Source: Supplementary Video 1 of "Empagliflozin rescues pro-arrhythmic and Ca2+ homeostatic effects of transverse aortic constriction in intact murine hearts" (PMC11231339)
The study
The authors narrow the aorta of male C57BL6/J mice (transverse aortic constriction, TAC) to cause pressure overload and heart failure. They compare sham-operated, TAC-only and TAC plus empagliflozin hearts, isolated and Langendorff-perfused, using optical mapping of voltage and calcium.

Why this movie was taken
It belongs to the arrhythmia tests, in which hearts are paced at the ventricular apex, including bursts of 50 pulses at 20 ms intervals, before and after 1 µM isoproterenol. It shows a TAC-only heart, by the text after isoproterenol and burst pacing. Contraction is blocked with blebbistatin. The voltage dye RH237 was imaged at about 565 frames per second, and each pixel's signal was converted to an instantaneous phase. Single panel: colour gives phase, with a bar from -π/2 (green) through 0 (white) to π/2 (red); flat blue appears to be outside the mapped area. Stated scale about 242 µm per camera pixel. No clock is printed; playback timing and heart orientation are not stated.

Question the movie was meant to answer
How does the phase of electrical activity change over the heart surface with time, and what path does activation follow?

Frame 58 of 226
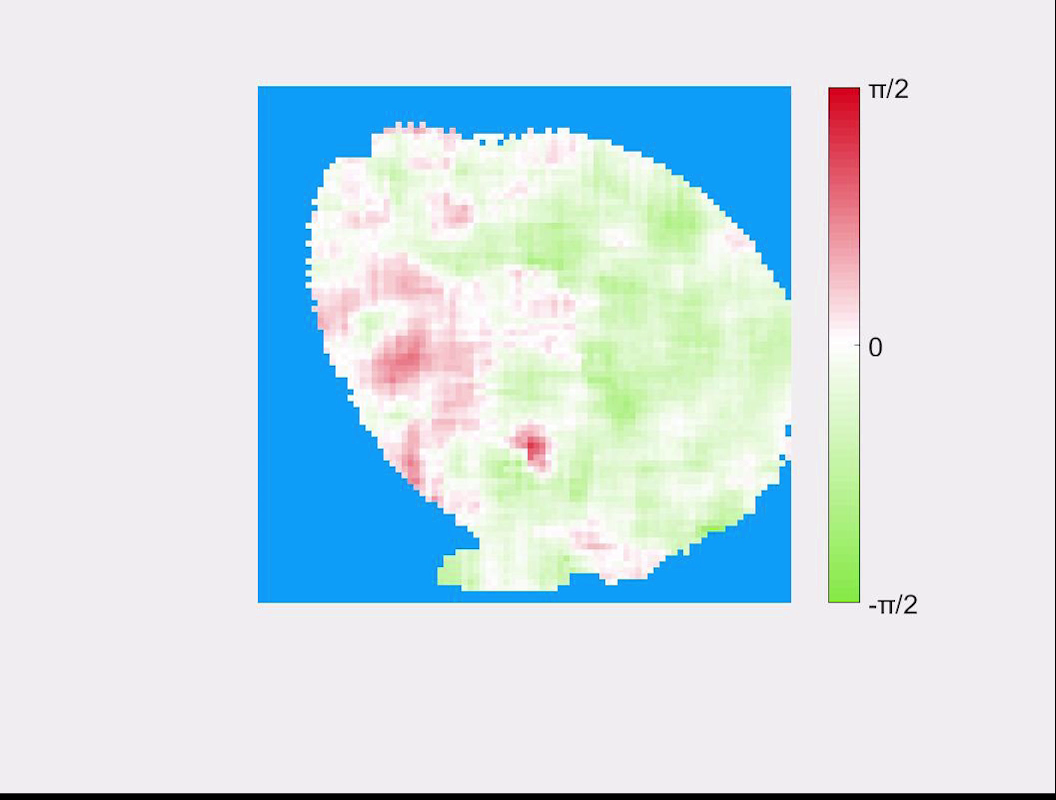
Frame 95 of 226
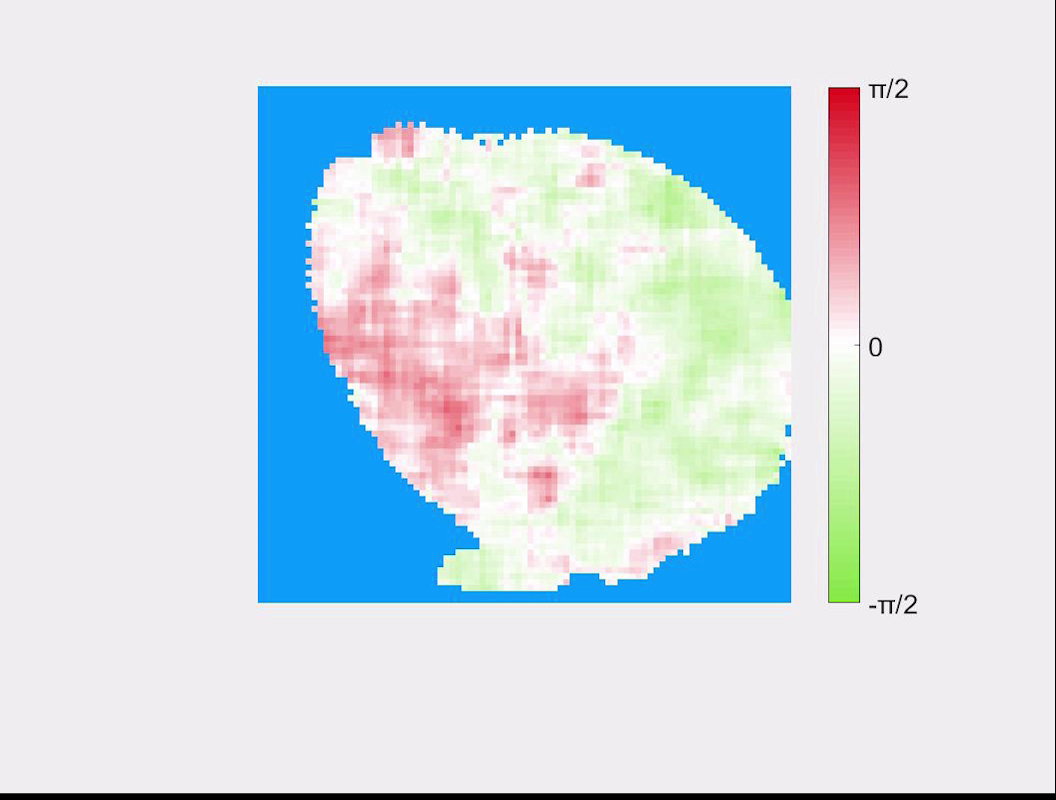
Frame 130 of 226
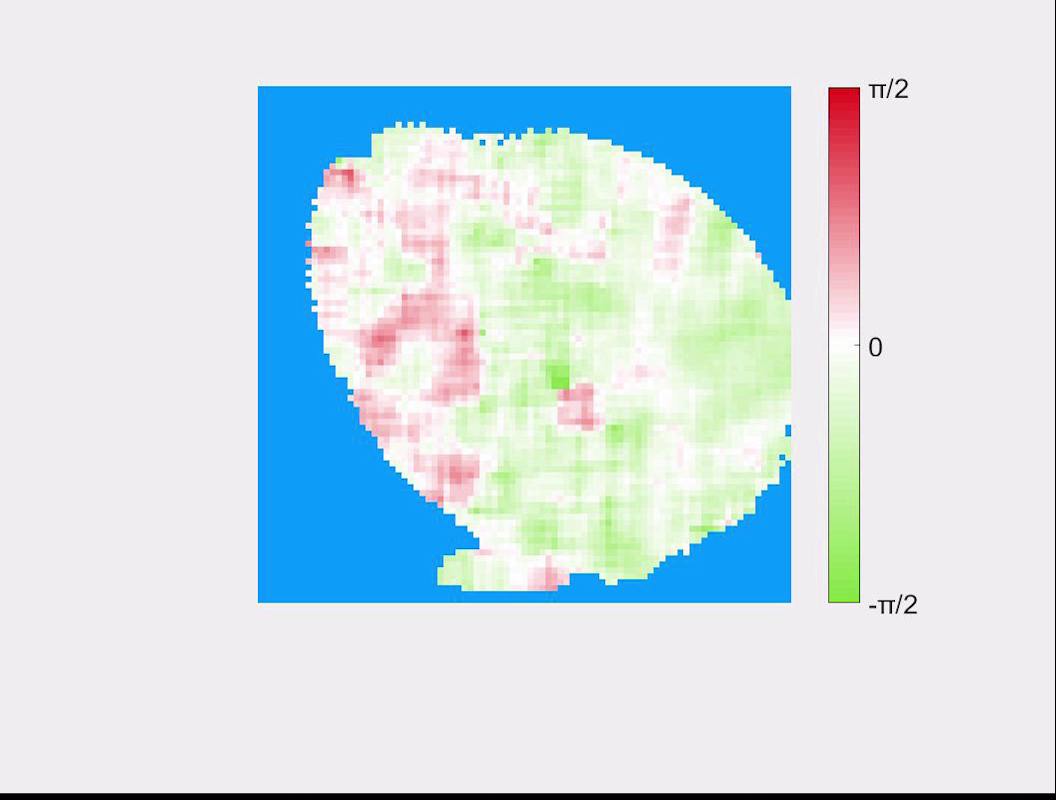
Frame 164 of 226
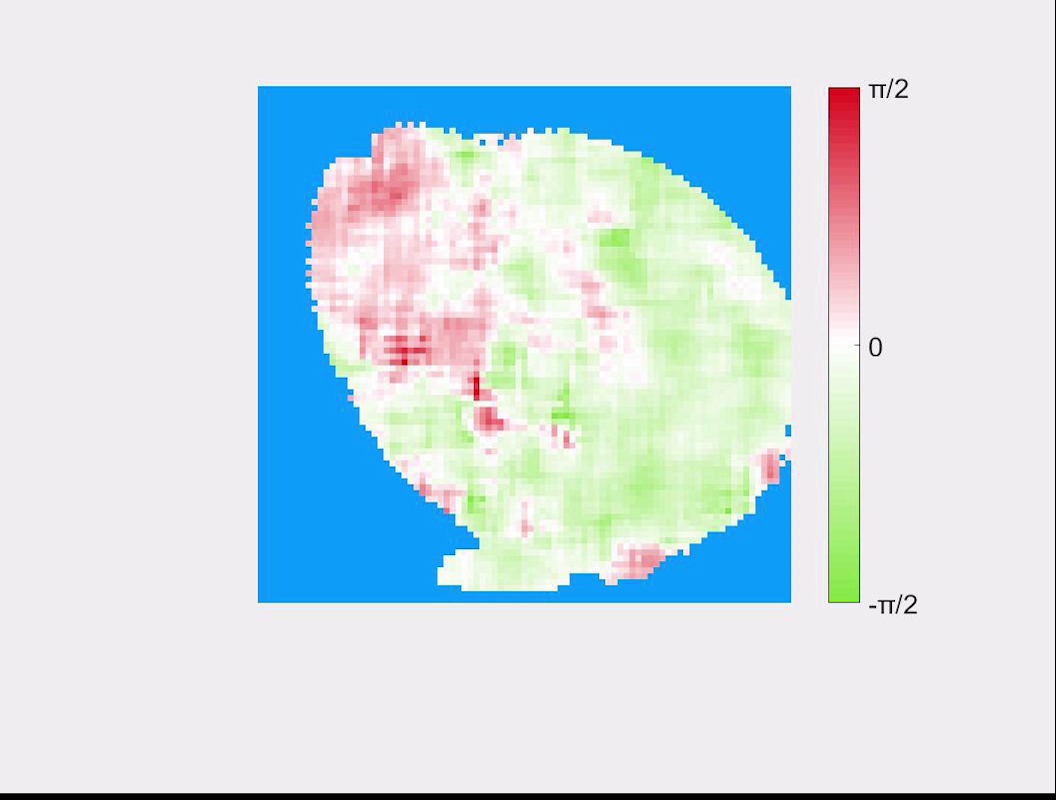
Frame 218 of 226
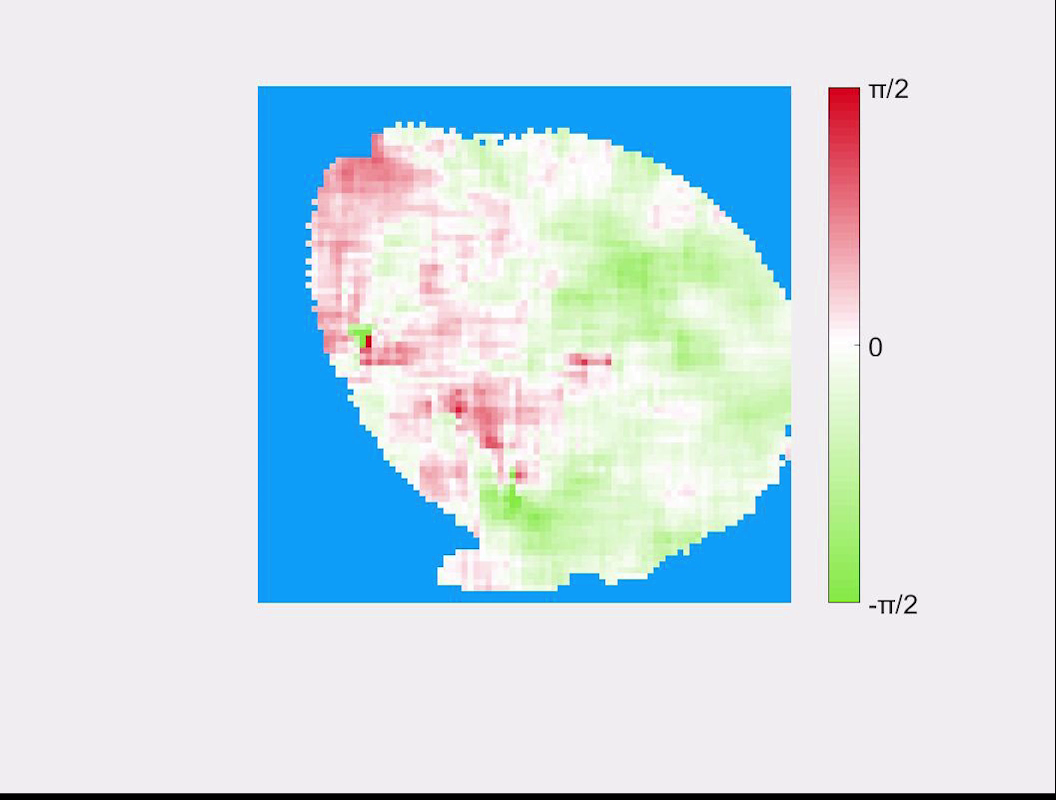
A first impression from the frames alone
The projection drifts against the ventricular wave, holds a near 2:1 relation for several cycles, then slips out. Seen: the far-wall wave repeats about every 18 frames. By eye on the sheets and kymograph, the projection is strong near frames 28, 52, 78, 110, 142-148, 181 and 206. Early intervals are about 25 frames, the middle ones about 32-36, and the last about 25 again. Its timing moves from joining the wave (26-28), to following it (46 to 52), to leading it (78, 110, 181), then joining it again (206). Inference: drift followed by a held offset is what two weakly coupled rhythms do when one transiently locks to the other. Plain 2:1 conduction block would not give the 25-frame intervals. Alternating 1:1 and 2:1 conduction with a changing delay, or a separate atrial rhythm, remain possible.

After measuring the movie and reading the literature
Atria beat apart from racing ventricles
In this one mouse heart the small lower projection is most likely part of the left atrium: it fires about eight times while the ventricles fire about twelve, usually together with the right-atrial edge, but eight beats are too few to show that the two rhythms lock together or what drives the atrial beats.

Two things come first because they went against the finding or could not be tested. Locking between the projection and the ventricle is not shown, and the source of the projection's beats cannot be determined from eight events in one heart.

When ventricles race in tachycardia, the atria may follow every beat, follow some, or go their own way. This movie was published to show ventricular re-entry, but it also carries a short record of the atria.

The first reader noticed a lower projection out of time with the ventricular wave. That is confirmed. The far wall peaks 12 times, every 17.8 frames with little variation. The projection fires 8 times, at intervals of 24-27 frames, then 32-37, then about 25. In 6 of 8 events the wall is quiet; the other two, at 28 and 206, overlap the ventricular wave. The muscle beside it belongs to the ventricular rhythm.

The paper's inset prints LA beside this lobe and RA at the lower right margin. That gave a test. Right-edge peaks fall within two frames of 7 of 8 projection events on a loose threshold and 6 of 8 on a strict one; for wall-quiet events, 5 of 6 and 4 of 6 (strict p 0.014, but 0.068 with a wider window). In frames when the ventricle is quiet, without any subtraction, the two edges correlate at 0.69, above every time shift (maximum 0.59), and neither follows the muscle next to it. The best of 227 other regions reached 0.48 against 0.63. Atrial identity is inferred from this and the labels; no electrogram exists.

Four of eight beats fall in a 0.22-cycle phase window, but reordered or resampled intervals do so in 5-10% of cases, three-beat plateaus in 20-28%, and overall phase preference is nil (Rayleigh p 0.42). Reading one double flash at frame 142 removes the plateau. Growing retrograde delay with dropped beats, then 2:1 block, would account for the 25-frame intervals without a second oscillator, but its recovery curve is matched by 69% of shuffles. An irregular atrial tachycardia remains open.

The source text never mentions atria, retrograde conduction or dissociation; Figs 5, 7-10 and the supplements do not plot it. The nearest paper opened describes retrograde Wenckebach in human nodal tachycardia, and VA dissociation in VT is textbook. What is left as new is small: atrial pixels in this published phase movie follow a different rhythm. Absolute times are uncertain, since the figure's cycle near 45 ms does not match 17.8 frames at 565 per second. Raw traces or an atrial electrogram would settle the driver.

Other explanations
1. Two weakly coupled rhythms with transient locking (first reader). For: 4 of 8 beats, 78 to 181, have phase .47-.69 with intervals near 2 cycles. Against: p = 0.05 (shuffled intervals) and 0.10 (bootstrap) for four beats, 0.28 and 0.21 for three; three long intervals are contiguous by chance in 14% of orders; Rayleigh p = 0.42. Reading the double event at 142 gives phase .29 and p = 0.15. About 0.15.
2. Independent atrial tachycardia, irregular and uncoupled. For: no significant phase preference. Against: a constant 29.8-frame clock leaves residuals up to 7.5 frames. A 25.5-frame clock fits 3, 28, 53, 78, 181 and 206 but not the strong flashes at 111 and 147, and lacks beats at 129 and 155. About 0.3.
3. Sinus rhythm dissociated from VT. Intervals are about 42-65 ms at 565 frames/s, or about 60-93 ms if this is the 45 ms VT of Fig. 10; both fast for sinus rhythm (established knowledge). About 0.05.
4. Artefact: edge noise, scattered ventricular light, or phase normalisation of a weak signal. For: low-signal edges; 2 of 8 events coincide with ventricular ones; RA contrast is modest (raw 0.02-0.25 at the wall-quiet events). Against: two distant edges agree when the ventricle is quiet (r 0.69) and neither follows its inland neighbour. A shared motion artefact of the heart's rim was not tested apart from the 227-ROI control. About 0.05.

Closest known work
Nearest opened: PMC12875976, human AVNRT with retrograde Wenckebach and fewer atrial than ventricular beats, said to mimic the VA dissociation typical of VT. Same: growing VA delay and dropped atrial beats (here only a candidate reading). Differs: human, nodal tachycardia, electrograms. Left as new: only that atrial pixels in one published mouse TAC 'ventricular' phase movie carry a different rhythm.
PMC13327769 (opened): panoramic optical mapping of rabbit hearts in atrial and ventricular arrhythmias; the AV node was ablated when required for atrial studies to isolate ventricular from atrial activity. Same method family; no atrial timing during VT in the passages read.
PMC11757823 (listing only): isorhythmic dissociation with brief synchronisation ('accrochage'), the clinical name for the first reader's idea.
PMC13544948 (listing only): fixed and alternating VA ratios (2:1, 3:2, 4:3).
PMC12221671 (listing only): mouse CPVT mapping; not checked for atria.
No mouse TAC paper with optical atrial timing during VT was found in ten searches; this is not proof of absence. AV dissociation and VA block during VT are textbook knowledge.

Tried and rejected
A first validity mask wrongly dropped white pixels; rebuilt from blue only. An early shuffle test gave p = 0 through a mismatch between two ways of computing phase; corrected value 0.05. RA residual peak at 104, and a weaker one at 173, lie beside ventricular peaks at 102 and 172 and were treated as leftover ventricular signal; 104 replaces 111 as the listed RA peak and is why one of eight events misses. Single-pass peak lists for the RA alone are noisier than for the LA and differ with smoothing. Rejected: constant atrial clock at 29.8 frames; missing-beat 25.5-frame clock; recovery-delay curve as proof of Wenckebach. LA-RA correlation peaks at zero lag, so activation order cannot separate sinus, retrograde and atrial sources.

